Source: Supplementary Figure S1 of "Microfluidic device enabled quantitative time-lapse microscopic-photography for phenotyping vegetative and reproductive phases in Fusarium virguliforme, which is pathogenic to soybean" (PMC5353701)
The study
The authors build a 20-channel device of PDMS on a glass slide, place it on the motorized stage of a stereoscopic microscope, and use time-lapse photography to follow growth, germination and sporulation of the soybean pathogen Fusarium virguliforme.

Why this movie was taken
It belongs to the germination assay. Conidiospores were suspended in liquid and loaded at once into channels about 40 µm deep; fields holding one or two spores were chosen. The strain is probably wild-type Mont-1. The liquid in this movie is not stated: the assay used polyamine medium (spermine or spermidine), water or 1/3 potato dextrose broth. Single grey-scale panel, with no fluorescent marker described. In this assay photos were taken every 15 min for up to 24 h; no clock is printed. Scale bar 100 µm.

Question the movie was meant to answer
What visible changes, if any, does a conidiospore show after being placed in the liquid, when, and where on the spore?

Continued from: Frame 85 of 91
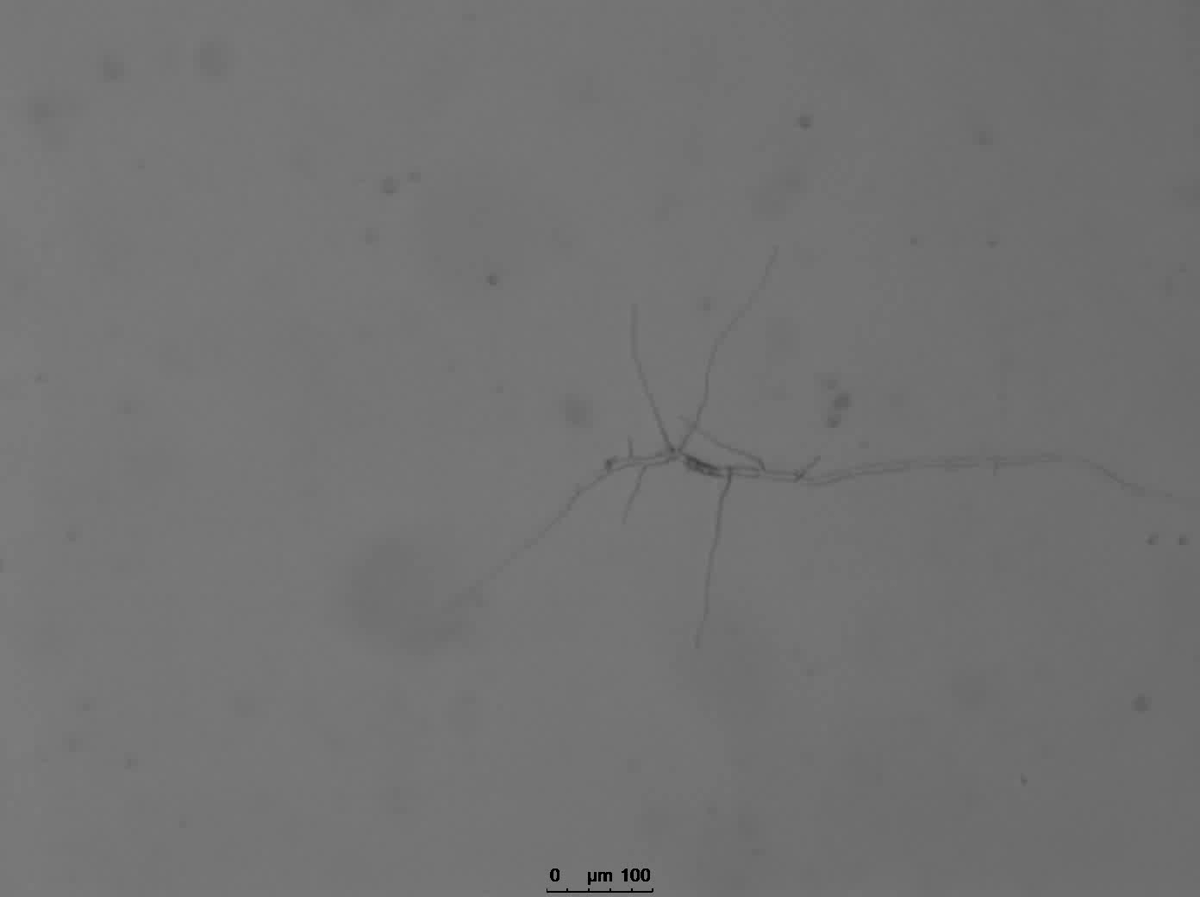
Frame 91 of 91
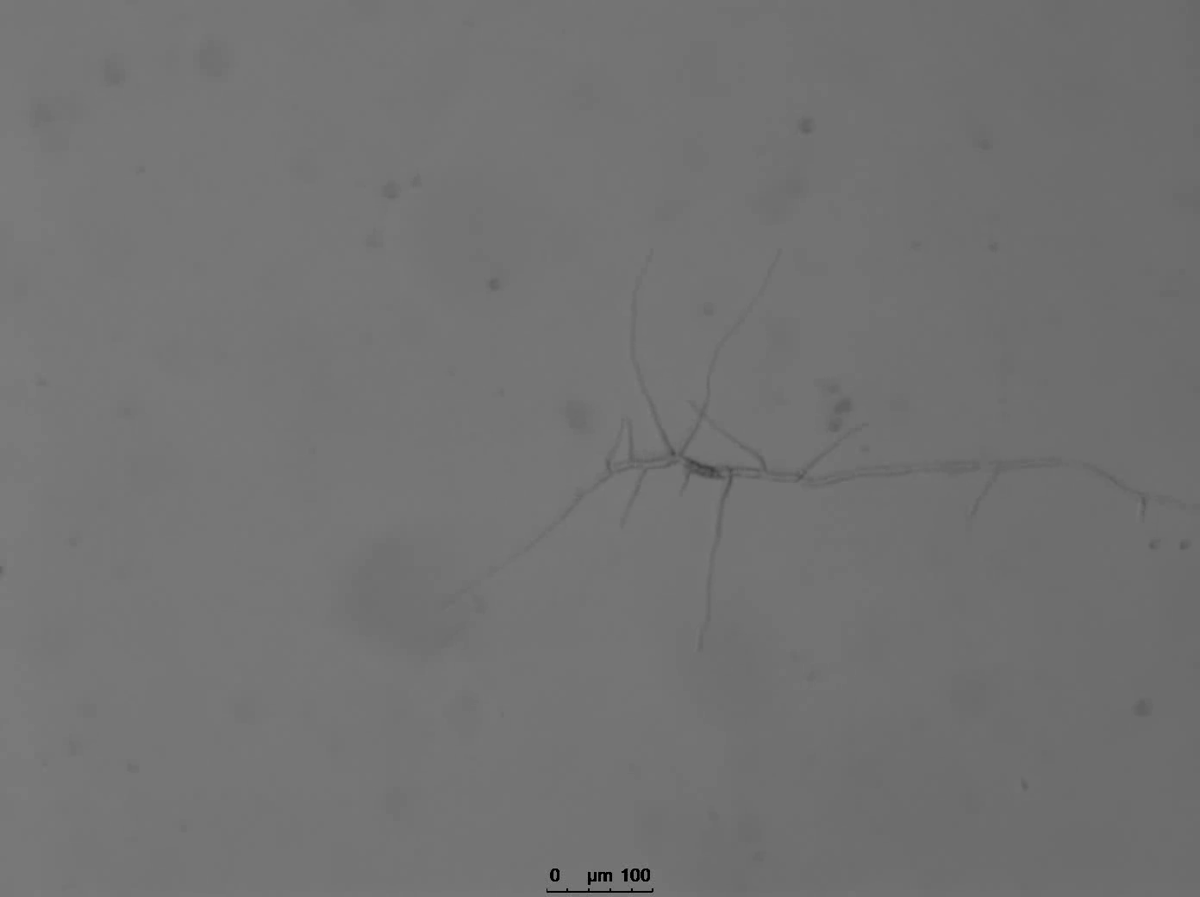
The germling is confining its growth to a few young tips while most others have stopped, so the stall is local, not a general running-down. The shoot from the older tube's base adds about 50 µm and the young branch on the opposite tube lengthens from about 25 to 75 µm, both near 35 µm/h at 15 min per frame. Both earliest side shoots and the lateral branch of the older tube show no clear advance. Their apices may have lost their vesicle supply to competitors.

New tips still form. The stub on the longest tube becomes a branch of about 50 µm, and a second arises further out from a dark dot at frame 88. A short outgrowth leaves the spore's flank by about frame 86, within about 5 µm of the end bearing the older tube, so it probably comes from that same end cell.

The bud on the older tube elongates beside its neighbour until their tips meet in projection by about frame 89 to 91. In *F. oxysporum* germlings, tips can home over about 8 µm and fuse (PMC5937734), but chance overlap is possible. The turned-back branch no longer lengthens. It swings on its base, and its crossing slides about 15 µm along the side shoot. A fused contact should stay put, so these two probably only overlap. No sporulation is visible.

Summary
A *Fusarium* conidium becomes a mycelium by setting up polar sites where, as known from other filamentous fungi, vesicles deliver wall and membrane while turgor drives the tip outward. Times assume 15 min per frame. This spore, about 45 to 50 µm long, showed no outgrowth until about 3 h, when one end tapered. The opposite end followed at about 3.5 h, the spore then stopped pivoting, and by 6 h both ends carried clear germ tubes. The tubes accelerated, and the later starter became the longer, passing 400 µm by 15 h and then leaving the field. Side outgrowths appeared beside both tube bases at about 9.5 and 10.5 h, and a true lateral branch at about 14 h. From about 16 h, new tips arose mostly near the spore, and later also along the longest tube. By 22.5 h most older tips had stalled while a few young ones grew at about 35 µm/h. Supply probably first exceeded what two tips could use, then became unevenly shared. The sheer amount of hypha suggests outside nutrients, but does not prove them.

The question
The conidium germinates, first at its two ends. One end tapers at frame 13 (about 3 h), the other by frame 15 (about 3.5 h), and frame 25 (about 6 h) makes bipolar germination certain. Second outgrowths follow near both ends at frames 39 and 43, and a short one leaves the spore's flank, close to one end, by about frame 86 (just over 21 h). The original body does not clearly lengthen or widen. The movie answers what and where clearly for this spore, and when to within about an hour, if the interval was 15 min. It cannot show whether this is typical, which liquid caused it, or what happened inside. No sporulation is visible.

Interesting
1. Every outgrowth from the spore arises at or within a few micrometres of an end; the middle shows none in about 22 h. End cells may be primed for polarity, or may suppress the middle cells. The pattern is clear, the cause a guess, and this is one spore. Staining septa and nuclei in many spores, and ablating end cells with a laser, would test it.

2. Older tips stall while some younger ones keep growing. Age is not the whole rule, since the turned-back branch, itself fairly young, also stops. Apices may compete for vesicles, or septa may isolate compartments. I am fairly confident of the stall, except in the faint older tube tip, and unsure of the cause. Labelled vesicles, septal dyes and focal stacks would help; cutting off a fast tip should revive a stalled one if they compete.

3. Two hyphal contacts behave differently. A bud and its neighbour meet tip to tip late on, whereas the turned-back branch crosses a side shoot and its crossing then slides along that shoot, which argues against fusion there. Young tips may home and fuse selectively, or the bud may simply overlap. My confidence in fusion of the bud is low. Confocal stacks, transfer of photoactivated cytoplasmic GFP across the contact, and a fusion-deficient mutant would decide.

